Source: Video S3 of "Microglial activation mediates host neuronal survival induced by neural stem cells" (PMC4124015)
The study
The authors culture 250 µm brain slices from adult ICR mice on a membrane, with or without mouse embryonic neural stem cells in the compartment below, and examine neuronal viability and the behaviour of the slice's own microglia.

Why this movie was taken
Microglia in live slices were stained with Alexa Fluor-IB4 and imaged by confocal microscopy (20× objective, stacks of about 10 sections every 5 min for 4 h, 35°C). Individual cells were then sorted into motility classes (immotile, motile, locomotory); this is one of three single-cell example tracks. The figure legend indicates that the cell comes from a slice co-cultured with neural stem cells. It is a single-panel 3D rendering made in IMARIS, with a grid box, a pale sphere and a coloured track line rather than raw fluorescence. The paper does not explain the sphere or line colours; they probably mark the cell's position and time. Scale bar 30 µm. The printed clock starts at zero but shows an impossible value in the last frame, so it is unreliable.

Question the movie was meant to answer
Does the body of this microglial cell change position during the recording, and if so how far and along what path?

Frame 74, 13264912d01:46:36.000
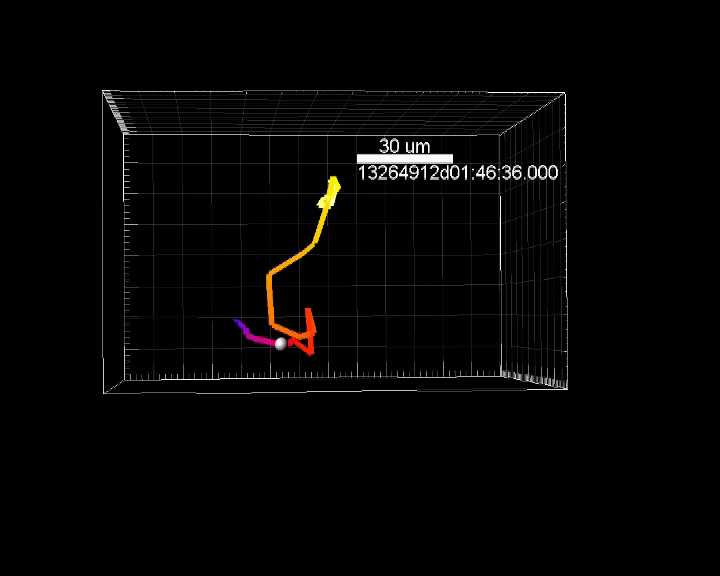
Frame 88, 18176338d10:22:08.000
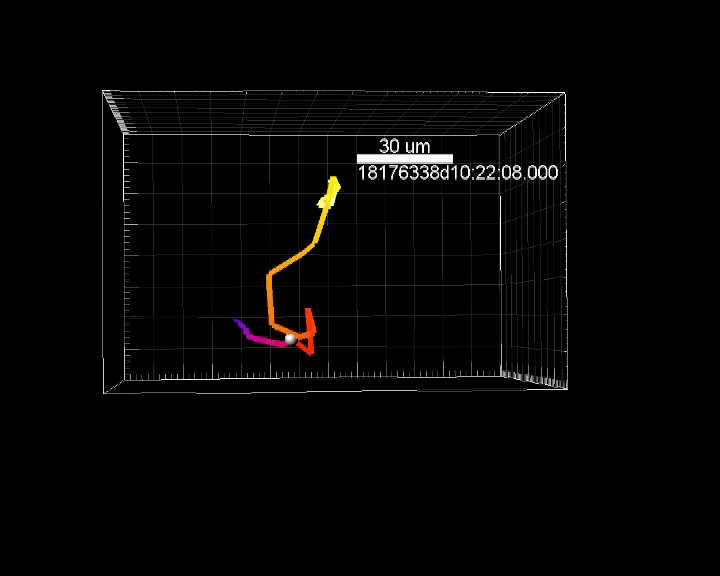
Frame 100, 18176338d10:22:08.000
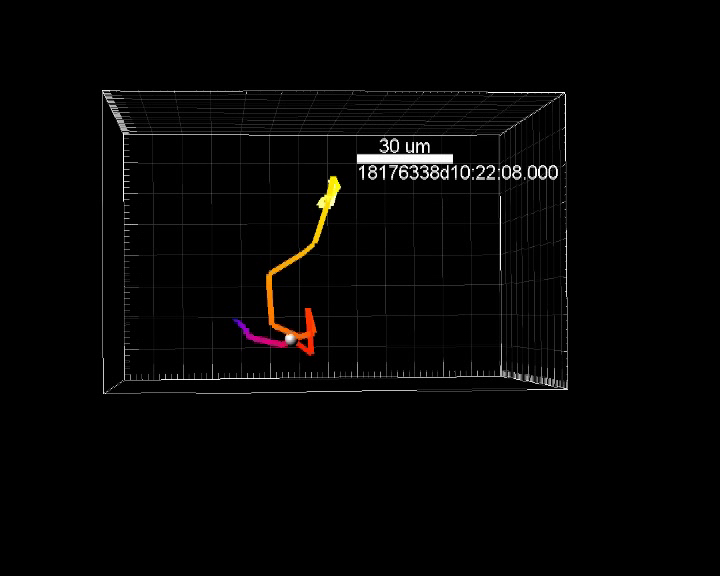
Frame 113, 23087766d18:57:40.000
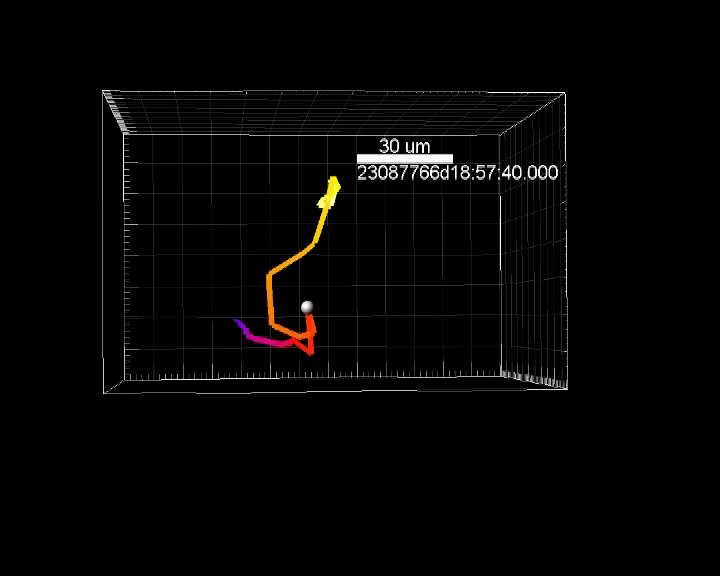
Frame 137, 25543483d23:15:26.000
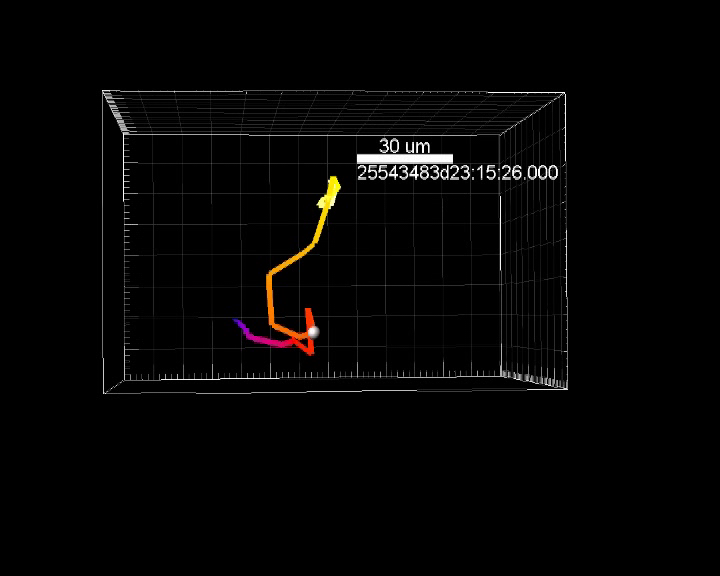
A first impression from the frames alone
Speed switches on well before direction becomes persistent, but both are lost together. Seen: divided by step length, the track has different boundaries from the direction-based phases in the notes. Up to clock 10809199d the steps are about 1-3 µm. From 13264912d to 45189191d there are 14 steps averaging about 8 µm (range about 1-14). After that, seven steps average about 3.5 µm and none is above about 5 µm. The fast state begins about seven time points before the sustained outward run and includes the sharp reversals. It ends at the same step at which the run breaks (frame 241). Established: in many migrating cells, faster movement goes with more persistent movement. Inference: this cell may first become contractile and motile with several competing fronts, then select one front, and later lose speed and polarity in a single event such as contact, loss of grip or loss of a cue. The recording may therefore contain one complete migration episode. This is one cell, and tracking switches could inflate the fast, tangled steps.

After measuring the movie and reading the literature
A microglia wanders fast, then runs, then stalls
One immune cell in a cultured mouse brain slice made large back-and-forth moves, then travelled steadily in one direction, then slowed and stayed put; the paper's raw fluorescence movie shows the same cell at 21 of its 26 time points, so most of the motion is not a tracking mistake.

What is missing comes first. This is one track of one cell. No other locomotory cell was properly tested, and the call budget is spent. The lead of speed over direction did not pass cleanly.

The first reader's numbers hold: four small steps (mean 2.4 µm), fourteen larger ones (7.9) and seven small ones (3.5, none above 4.2). The fourteen split into a tangle that goes nowhere (straightness 0.29) and a run (0.80). The best estimate puts the drop in speed at the same point where the run breaks, visible from frame 238.

Several results narrow the claim. The best onset of fast movement is step 7, so the lead over the run is about four time points rather than seven, and one bootstrap interval allows no lead. The interval for the end is also wide (steps 7-18 or 12-18). The tangle is not significantly slower than the run (p=0.26) or faster than the end (p=0.13). The slow start was itself straight (0.89), so direction was lost and regained, not first acquired after speed. In the last phase the run is gone, but successive steps still curl smoothly (mean cosine 0.32).

The main danger was that a tracker hopped between cells, which lie a median of 11 µm apart; a permissive linker makes similar tracks. The raw movie speaks against this. Turned by 180 degrees and offset by five points, the path falls on a bright cell in 21 of 21 raw time points of Video S1 (score 2.50; best wrong orientation 1.46). This is the thick-arrowed cell of Fig. 3C. The largest reversal is there, with no other detected cell within 19 µm at its far point. A swap at t5-t8 is not fully excluded. Drift-corrected means are 7.5, 9.8 and 4.5 µm. The slow start precedes Video S1 and is unchecked.

In projection the tangle lies beside a large dim body, and the run ends by a second large body. Arrest on contact is possible but depth is unknown. Competing fronts, contractility and polarity are untested.

Real intervals in Video S1 are about 9.4 min, and its clock skips nearly two hours inside the run. The images show no matching change, so this is probably a clock artefact.

The paper plots the path in Fig. 3E without analysing it in the passages read. Coupled speed and turning is known in T cells, and roaming microglia in slices are known. What is left is one real, unreplicated example of intermittent migration in a microglia.

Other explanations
1. Chance, a persistent random walk with broad step lengths. For: n=1 cell, 25 steps, wide break intervals, p=0.26 and 0.13 against the tangle, directional slow start. Against: shuffle p=0.007-0.018 for speed breaks, 0.009 for the run. About 40% for the early lead, about 15% for the end.
2. Track switching between crowded cells. For: median spacing 11 µm, like the fast steps; a permissive linker in this field makes such tracks; neighbours 9.7-14.2 µm away at S3 t5-t8. Against: raw match 21 of 21, intensity 168-228, isolated reversal point, one visible ring-shaped cell after the run. About 10%.
3. Timing. S1's clock jumps from 1:43 to 3:39 between its t11 and t12, S3 t16 to t17, inside the run. If real, that 12 µm step took about 2 h and speed there is wrong. Against: aligned correlation 0.896 across it (other pairs 0.84-0.90) and drift 0.6 µm; 26 points at 9.4 min make about 4 h. Clock or restart artefact about 75%.
4. Drift as the slow start. S1 drift is about 1 µm per step, but after the 180-degree turn it points opposite to the slow start; drift during t0-t4 itself is unknown.
5. Motion in depth shortens projected steps (perhaps the 0.8 µm step); not measurable.

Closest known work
Nearest opened: PMC7237209, T cells in zebrafish. Speed and turning are coupled and cells go straighter during faster periods. Same: step length against turning along tracks. Differs: many cells; here one microglia with a fast phase that is not straight.
PMC13365027 (opened): aged and prion-infected slices, a subset of microglial somata travels long distances in 3 h. Same: roaming microglia in slices. Differs: whole-track summaries; no within-track switch in the passages read.
PMC12782555 (abstract only): reactive microglia with a new neuron-surveying mode.
PMC10110959 (abstract only): dendritic cells with slow-diffusive, slow-persistent and fast-persistent modes.
PMC3398896 (abstract only): microglia migrating in injured slices.
Left as new: one example, in 1 of 1 cells, of a fast undirected phase before a run in a microglia. The search was limited to titles and abstracts.

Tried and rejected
Track switching was my leading idea after; a check went against it. The first template search found no match because it never combined the 180-degree view with the 5-point offset; I saw the matching shape by eye in a check and then tested it against 47 other orientations and five other lags. Thin-arrowed cell as the S3 cell: rejected. Drift as the source of the fast steps: rejected. Failed sphere detections; a check was clipped at the crop edge, replaced by a check. S4 measurement in a check found only 4 time blocks; a check is rough (about 0.7 µm per step). My first report called the end 'sharp' and the observation 'confirmed'; both are now narrowed because of the bootstrap intervals and the directional slow start.

